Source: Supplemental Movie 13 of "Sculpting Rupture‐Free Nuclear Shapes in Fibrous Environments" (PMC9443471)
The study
The authows culture cells on suspended, fibronectin-coated polystyrene fibers of controlled diameter and spacing, which mimic fibrous extracellular matrix, and study how the fibers affect cell shape, forces and the nucleus.

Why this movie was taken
It is part of a test of nuclear envelope integrity in cells with a weakened nuclear lamina. The cells are C2C12 mouse myoblasts with shRNA knockdown of lamin A/C, on what the label calls large diameter fibers (exact diameter not given). They express mCherry with a nuclear localisation signal (NLS; the label prints "NSL"), shown in red: it normally collects in the nucleus and can leak into the cytoplasm if the envelope ruptures. Red is overlaid on a greyscale transmitted-light image in a single panel. The methods give a 20x objective and one image every 3 min for NLS-mCherry cells. The printed clock runs from 00:00 to 01:57, apparently hours:minutes. A scale bar is shown, but its length is not stated.

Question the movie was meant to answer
Where is the NLS-mCherry signal over time in lamin A/C knockdown cells on these fibers, and does it indicate an intact or a ruptured nuclear envelope?

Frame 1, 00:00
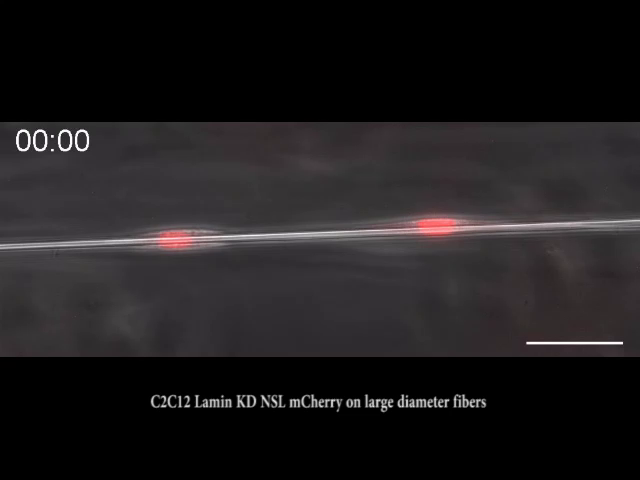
Two lamin A/C-depleted myoblasts cling to a suspended fiber, each drawn into a thin spindle whose tapered ends run along it. Cells attach to the fibronectin coating; in glioblastoma cells on similar single fibers, contractile stress fibers compress the nucleus and its envelope folds inward where it meets the fiber (PMC9982589). Lamin A/C normally forms much of the stiff meshwork beneath the inner nuclear membrane. With less of it, the nucleus deforms more easily and, in other cells under confinement, the envelope can bleb and tear.

NLS-mCherry reports on that barrier. Importins carry it through nuclear pores faster than it escapes, so it accumulates inside; a tear would let it spill into the cytoplasm within minutes, and repair would let import gather it back.

At the start, both cells hold the reporter in a compact nucleus, so both envelopes appear sealed and import is working. The right-hand cell's two tapers carry only a weak, equal signal, roughly a tenth of its displayed nuclear brightness, as expected of a small unimported pool plus some out-of-focus light. The nuclei are elongated along the fiber, the right-hand one slightly more so, consistent with lateral squeezing. The left-hand cell bulges on both flanks of the fiber with its nucleus astride it, while the right-hand nucleus sits more to one flank; the fiber's bright line hides any groove. One frame cannot exclude an earlier, repaired rupture.

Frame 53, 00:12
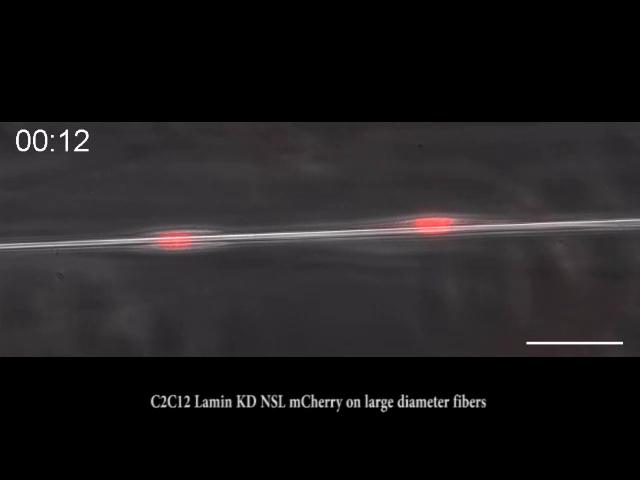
Both envelopes still hold their import cargo: across these 12 minutes NLS-mCherry stays concentrated in each nucleus, with no sustained cytoplasmic rise or nuclear dimming. Lamin A/C loss has therefore not caused a detectable rupture here. A small tear that resealed between the 3-minute images could still be missed, as could a slow leak offset by continued import.

The right-hand cell slowly shifts its nucleus along the fiber toward its neighbour, by roughly a tenth of the nucleus's length, and the swollen cell body around it shifts by a similar amount. The neighbour's nucleus stays almost in place, so this is not simply stage drift. The nucleus and body are therefore probably carried together by actomyosin or microtubule motor forces, perhaps as the whole cell creeps along; its thin ends are too faint to confirm that. The nucleus keeps its elongated outline but settles slightly more to its own flank of the fiber, while the neighbour's nucleus edges slightly toward the opposite flank. Opposite shifts argue against stage movement, though they are still small.

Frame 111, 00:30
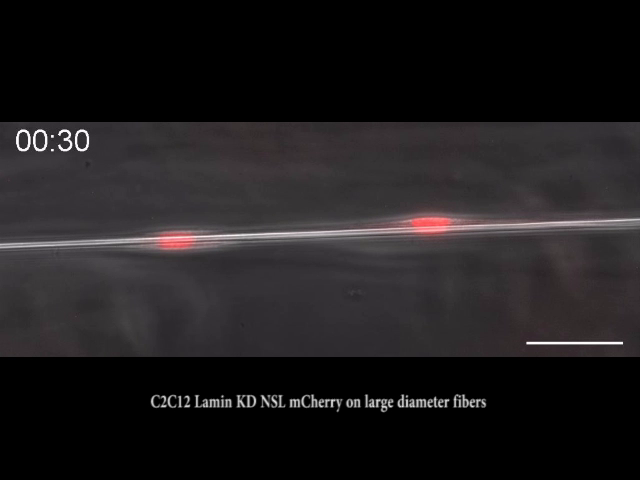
Both nuclei keep their import cargo through 30 minutes: NLS-mCherry stays confined to each nucleus, and neither cell shows a sustained cytoplasmic rise or a matching nuclear loss. A substantial rupture should have appeared in at least one of these 3-minute images. In the study's movie of C2C12 cells squeezed in a microfluidic channel, a rupture takes a nucleus to about three-fifths of its brightness within one interval, and it has still not fully recovered some 40 minutes later. This strengthens the case for intact envelopes despite lamin A/C depletion, though a very small or quickly sealed tear remains possible.

The left-hand cell meanwhile shifts across the fiber rather than along it. Its bulge on the flank where the neighbour's nucleus lies shrinks by about a fifth from 00:12, the opposite bulge persists, and its nucleus edges the same way. The cell may be slipping or rolling around the fiber; the movie does not show which.

The right-hand cell's nucleus creeps slightly farther toward its neighbour, by less than a tenth of its length, and makes no clear progress after about 00:24. Opposing cytoskeletal pulls on it are probably now close to balanced. Both nuclei stay elongated with no bleb, so the remaining lamina, probably including B-type lamins, appears able to bear the current load.

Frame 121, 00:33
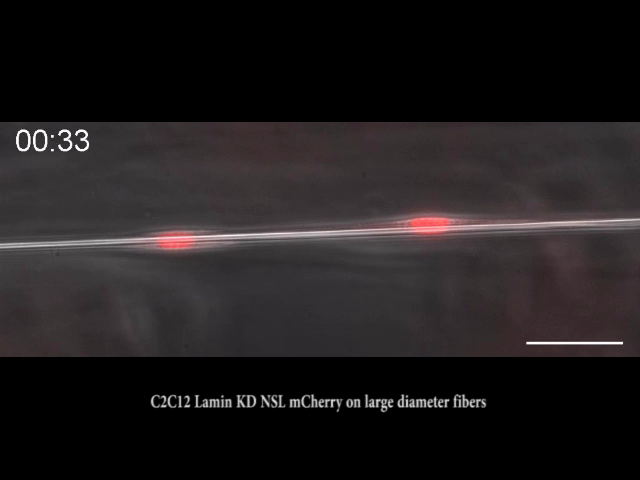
Both nuclei keep hold of NLS-mCherry over this single 3-minute step, so neither lamin A/C-depleted envelope shows a new rupture. The faint rise in reporter-channel signal at 00:33 also covers areas with no cell, so it is background rather than cargo escaping. A real leak would brighten one cell's own cytoplasm, dim its nucleus and fade along its tapered ends. Neither nucleus dims, and the slight tint along the right-hand cell's extension was already there at 00:30 and does not rise clearly above the background.

The right-hand nucleus stays essentially in place, with the same elongated outline and no bleb. This supports the earlier idea that the pulls on it are close to balanced, though one interval is too short to tell balance from a pause. The neighbour's nucleus is equally steady.

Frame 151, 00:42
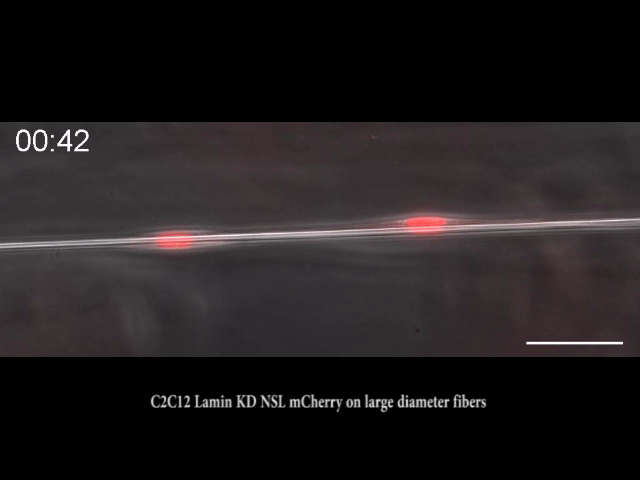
Both lamin A/C-depleted cells still confine NLS-mCherry to their nuclei at 00:42. Neither nucleus dims and neither cytoplasm brightens, so there is still no sign of rupture, and the faint tint along the right-hand cell's extension has not grown.

The right-hand cell moves its nucleus again, by about a tenth of the nucleus's length toward its neighbour. Nearly all of this occurs between 00:33 and 00:39, and the nucleus then holds still to 00:42, while the neighbour's nucleus stays put. The earlier stop was therefore a pause, not a lasting balance of pulls. Such stop-and-go movement would fit contractile or motor forces that intermittently outweigh adhesion and drag. The swollen cell body around the nucleus seems to shift with it, which hints at whole-cell creep, but the cell's ends remain too faint to confirm that.

The nucleus makes this step without a bleb or lasting elongation, so its weakened envelope withstands whatever force moves it.

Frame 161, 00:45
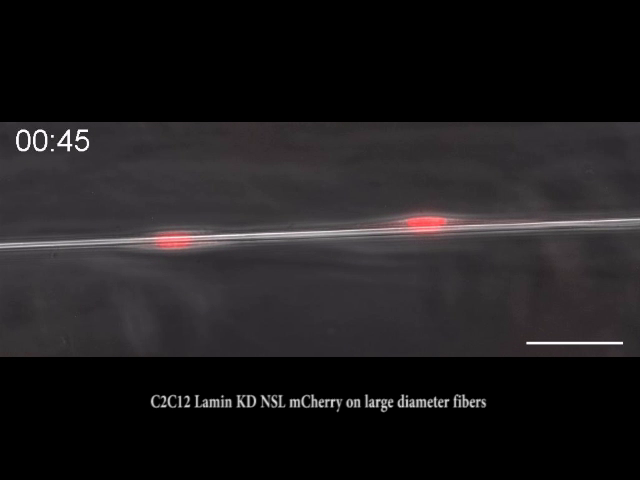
Both lamin A/C-depleted cells keep NLS-mCherry in their nuclei through this 3-minute step, with no bleb or new cytoplasmic signal, so neither envelope shows a rupture. Both nuclei also stay in place along the fiber to within the frame-to-frame jitter, so the right-hand cell's pause, which began around 00:39, continues.

The diffuse reporter-channel haze in cell-free areas falls at 00:45, supporting the view that it is background. A faint tint remains along both tapers of the right-hand cell, almost equally, and more weakly along its neighbour's, while cell-free fiber between them carries much less. This refines the 00:33 note: some of the tint probably belongs to the cells. Because it is shared by both cells, symmetrical about the right-hand nucleus and has not grown, it fits a small cytoplasmic pool, such as newly made reporter awaiting import or molecules slipping back through pores, better than a fresh tear. Scattered light along the fiber could also contribute.

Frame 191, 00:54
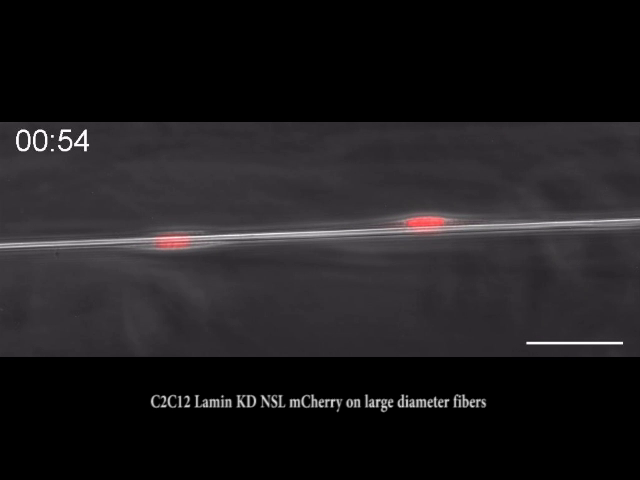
Both lamin A/C-depleted cells keep NLS-mCherry in their nuclei through 00:54, so import still outpaces any escape and neither envelope shows a rupture. The cell-free haze disappears by 00:48. The taper tint of both cells falls steeply with it, to about a third of its 00:45 level in the right-hand cell, and the neighbour's nucleus dims slightly. A leak would raise the tapers as the nucleus dims, so a shared change in background, focus or display level explains this better.

Both cells also lie more clearly on opposite flanks of the fiber. The right-hand nucleus loses much of its signal across the fiber, beyond what the weakening haze easily explains, and the left-hand nucleus loses signal on its neighbour's flank. They may be slipping or rolling around the fiber, perhaps as adhesion or tension around it becomes uneven.

The right-hand nucleus makes no net progress along the fiber. It edges away from its neighbour until 00:51, together with its cell body and by less than a tenth of its length, then returns in one 3-minute step. Its pause since 00:39 is therefore a tug-of-war with small yields, in which neither end prevails. Neither nucleus blebs, so the weakened lamina appears to bear this load.

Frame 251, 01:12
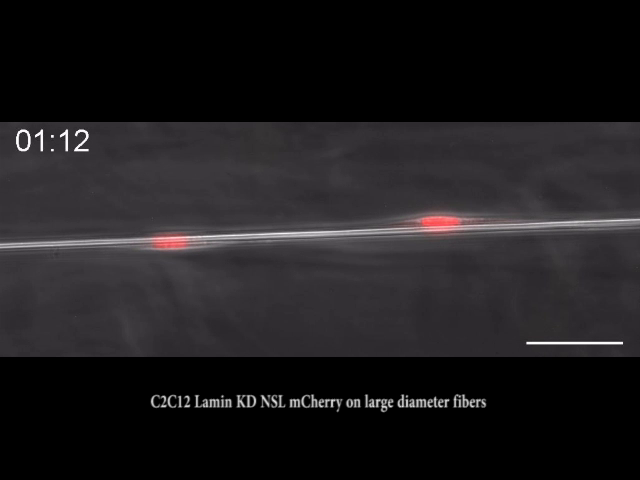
The right-hand lamin A/C-depleted myoblast reverses its nucleus, carrying it away from its neighbour by a little over a third of a nuclear length and more than undoing the earlier creep. Movement begins gently around 00:57-01:00, and about half of it falls after 01:06. The neighbour's nucleus barely moves along the fiber, so drift cannot explain this. The swollen cell body travels with the nucleus, probably because actomyosin pull along the extension on that side now dominates, or adhesion behind has weakened. Whole-cell migration remains unproven, since the ends are unclear. The long pause therefore ended in a change of direction, not a lasting force balance.

The left-hand cell keeps losing the bulge it had on its neighbour's flank of the fiber, which is down to about half its starting height, so its body and nucleus now lie mainly on the opposite flank.

Both nuclei retain NLS-mCherry during this, the largest displacement so far, without bleb or lasting elongation, so neither shows a rupture. At 01:12 the faint tint rises again in both tapers of the moving cell and in its neighbour's, as the neighbour's nucleus also brightens. Nucleus and cytoplasm rising together in both cells fits a shared imaging change, not cargo leaving one nucleus.

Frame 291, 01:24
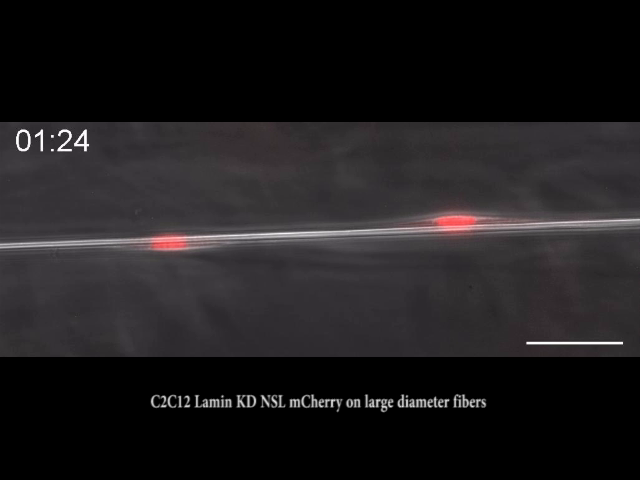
The right-hand lamin A/C-depleted myoblast keeps carrying its nucleus away from its neighbour, by a little over a third of a nuclear length in 12 minutes. The gain is about a tenth of a length at nearly every 3-minute step, much the pace reached after 01:06, so the earlier stop-and-go shuffling has given way to persistent movement. The swollen cell body and its trailing taper advance with the nucleus, which makes whole-cell migration along the fiber more likely than sliding of the nucleus inside a stationary cell. Sustained front-directed traction with rear release is a probable cause, though neither end is clearly visible. The neighbour's nucleus moves little along the fiber, but its cell flattens further on the flank facing away from its body, so that almost all of its swelling now lies on one side.

Both nuclei keep NLS-mCherry concentrated, and the moving one neither blebs nor clearly lengthens, so its weakened envelope shows no rupture under continued transport. By 01:24 the faint tint has risen in the tapers of both cells, the haze has returned weakly to cell-free areas, and the neighbour's nucleus has brightened too. A leak would dim a nucleus as its tapers brighten, so this shared rise is better explained by imaging conditions.

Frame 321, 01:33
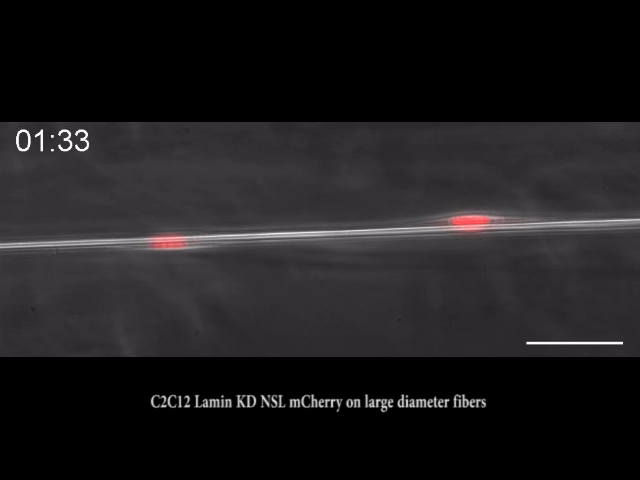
The right-hand lamin A/C-depleted myoblast keeps carrying its nucleus away from its neighbour, covering a little over a third of a nuclear length in 9 minutes. Each 3-minute step gains slightly more than a tenth of a length, as fast as before or a little faster. The swollen cell body and trailing taper move along too, further favouring persistent whole-cell migration over the nucleus sliding within a stationary cell. Traction ahead of the nucleus probably still outweighs adhesion behind, though the cell's ends remain unresolved. The granular material just ahead of the nucleus may be organelles carried along with it.

The moving nucleus keeps its NLS-mCherry and its length, with no bleb. Its neighbour stays put and looks slightly duller, but its cytoplasm does not brighten. The cell-free haze and the right-hand cell's taper tint also fade, so a change in illumination or focus explains this better than leakage. Neither envelope shows a rupture, and the fading tint argues against cargo accumulating in the cytoplasm.

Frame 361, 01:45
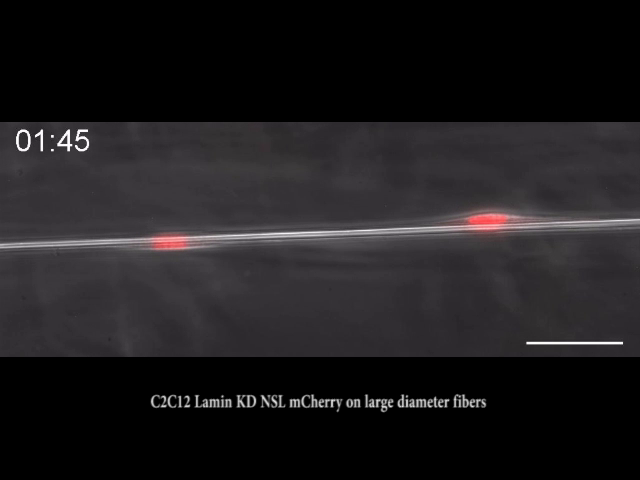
The right-hand lamin A/C-depleted myoblast keeps carrying its nucleus away from its neighbour, by a little under half a nuclear length in 12 minutes. It averages just over a tenth of a length per 3-minute step, much as before, so the small unevenness between steps is no clear slowing or pause. Since about 00:57 the nucleus has gone roughly one and a half of its own lengths. The swollen body and both tapers near it keep pace, which fits a cell crawling along the fiber with sustained traction ahead and release behind, though its ends are still unresolved.

The moving nucleus keeps its length, elongated outline and concentrated NLS-mCherry, with no bleb, so its envelope still shows no rupture. Its faint taper tint rises from the 01:33 low, more in the leading taper than the trailing one, perhaps because more cytoplasm lies ahead of the nucleus. The stationary neighbour's tapers and its nucleus, duller at 01:33, brighten over the same minutes. Leakage followed by re-import would move nucleus and cytoplasm in opposite directions, so this shared rise supports focus or illumination instead.

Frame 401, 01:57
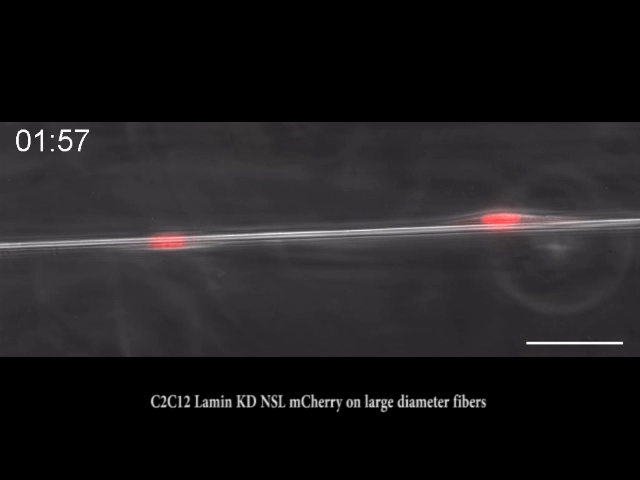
The right-hand lamin A/C-depleted myoblast still carries its nucleus away from its neighbour, by about a third of a nuclear length in 12 minutes. Its steps shrink to about a twentieth of a length between 01:48 and 01:54, then recover to about a tenth in the last interval. Its swollen body moves along too, still favouring whole-cell crawling. Traction may have weakened or drag risen briefly, though a slowdown this small could be ordinary variation. The neighbour's nucleus stays put.

Both nuclei end the movie with NLS-mCherry concentrated inside, and the moving one has travelled nearly two of its own lengths since 00:57 without bleb, evident dimming or clear lengthening. Much of it is at full display brightness, so a small loss from it would be hidden. The faint taper tint rises and falls in both cells together, without a lasting build-up. The signal across the fiber from the moving nucleus remains weaker than in the first half-hour, even when the neighbour's nucleus looks brighter than it did then. The nucleus therefore probably did lie partly across the fiber at first and has since settled on one flank, although scattered light contributes.

Over these two hours, neither envelope shows a rupture; brief, small leaks and events outside the recording remain possible. Two cells cannot show that lamin A/C is dispensable, only that these envelopes apparently withstood the load on this fiber.

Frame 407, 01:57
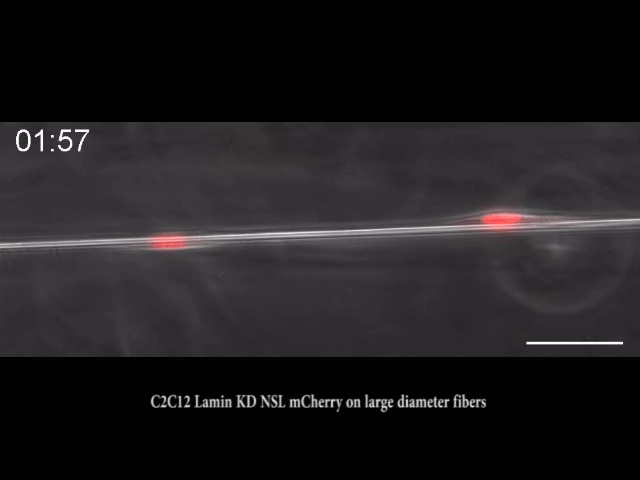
Neither lamin A/C-depleted myoblast visibly changes, because the clock stays at 01:57 and the movie appears to hold its last image. The stillness of the right-hand nucleus is therefore not evidence that its cell has stopped crawling, and the steady NLS-mCherry adds no further time to the test of either envelope.

The last recorded state still has the reporter concentrated in both nuclei, with only the faint taper tint outside the right-hand one. This fits import outpacing any escape through envelopes with no detectable rupture. The held image cannot settle whether the weak signal across the fiber from that nucleus is scattered light or a thin part of the nucleus lying against the fiber.

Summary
Two lamin A/C-depleted myoblasts adhere along one suspended fiber, which holds each in a spindle shape with an elongated nucleus. Importins concentrate NLS-mCherry inside, so its retention reports a sealed envelope and working import. At 00:00 both nuclei hold the reporter.

The right-hand cell moves its nucleus and swollen body toward its neighbour in small steps until about 00:39, by roughly a quarter of a nuclear length, then pauses apart from one brief excursion around 00:51. Around 00:57 it reverses. By 01:57 nucleus and body have travelled together away from the neighbour by nearly two nuclear lengths, most of it after 01:06, slackening briefly between 01:48 and 01:54. This fits whole-cell crawling, probably by actomyosin traction ahead and adhesion release behind, although neither end is resolved. The neighbour's nucleus creeps only about a fifth of its length along the fiber over the whole movie, in the opposite direction. Its main change is sideways: it starts astride the fiber and, mostly by 01:24, the cell's swelling lies almost entirely on one flank, opposite the right-hand cell's.

Through rest, reversal and transport, neither nucleus blebs or visibly loses its cargo. The remaining lamina, probably including B-type lamins, appears sufficient for this load.

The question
NLS-mCherry stays concentrated in both nuclei from 00:00 to 01:57, which indicates envelopes without detectable rupture. The movie answers this clearly for these two cells at 3-minute sampling, but only partly for knockdown cells in general. The frames at 00:00, 00:54, 01:33 and 01:57 show bright nuclei and no sustained cytoplasmic rise. At 00:33 the raised signal also covers cell-free areas, so it is background. A faint taper tint, roughly 4 to 14% of displayed nuclear brightness in the right-hand cell, rises and falls in both cells together and broadly with the left-hand nucleus, the opposite of a leak. For comparison, in the study's movie of C2C12 cells in a microfluidic channel, a nucleus drops to about three-fifths within one 3-minute step, the cytoplasm behind it brightens to over half the nuclear level, and recovery is incomplete after some 40 minutes. Nothing like that happens here. Tiny or quickly resealed tears remain possible, and display saturation of the right-hand nucleus could hide a small loss. Fibroblast nuclei pushed past slender posts also rarely rupture, in about 5% of cases (PMC9376816). This movie itself includes no control cells, other fiber diameters or measure of knockdown, so it cannot show how lamin loss or fiber size changes rupture risk.

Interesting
1. The right-hand cell reverses after a pause of about 18 minutes, while its neighbour barely moves along the fiber. It may have repolarised, perhaps after contact with the neighbour's unseen tip. The reversal is certain, the cause speculative. Membrane and actin labels would reveal contact and polarity; isolated cells would test whether a neighbour is needed.

2. Both nuclei move from lying partly across the fiber to opposite flanks of it, the right-hand one mainly by 00:54 and the left-hand one gradually to about 01:24. The cells may slip or roll around the fiber, which could change where it indents the nucleus. Confidence is good for the left-hand cell, whose bulge on one flank falls to under half in transmitted light, and moderate for the right-hand one, where scattered light blurs the fiber-facing edge. Only the right-hand cell goes on to travel, so sitting beside the fiber does not by itself predict movement. Confocal sections with labelled fiber and lamin B could relate nuclear position to indentation.

3. Close to the nucleus, the right-hand cell's faint tint is equal in its two tapers until the reversal and becomes stronger in the leading one afterward. It may mark thicker cytoplasm ahead of the nucleus in the moving cell, a consequence of polarity and not a forecast of direction. Confidence is low, since fiber scatter could contribute. A cytoplasmic volume marker in many cells would test this.

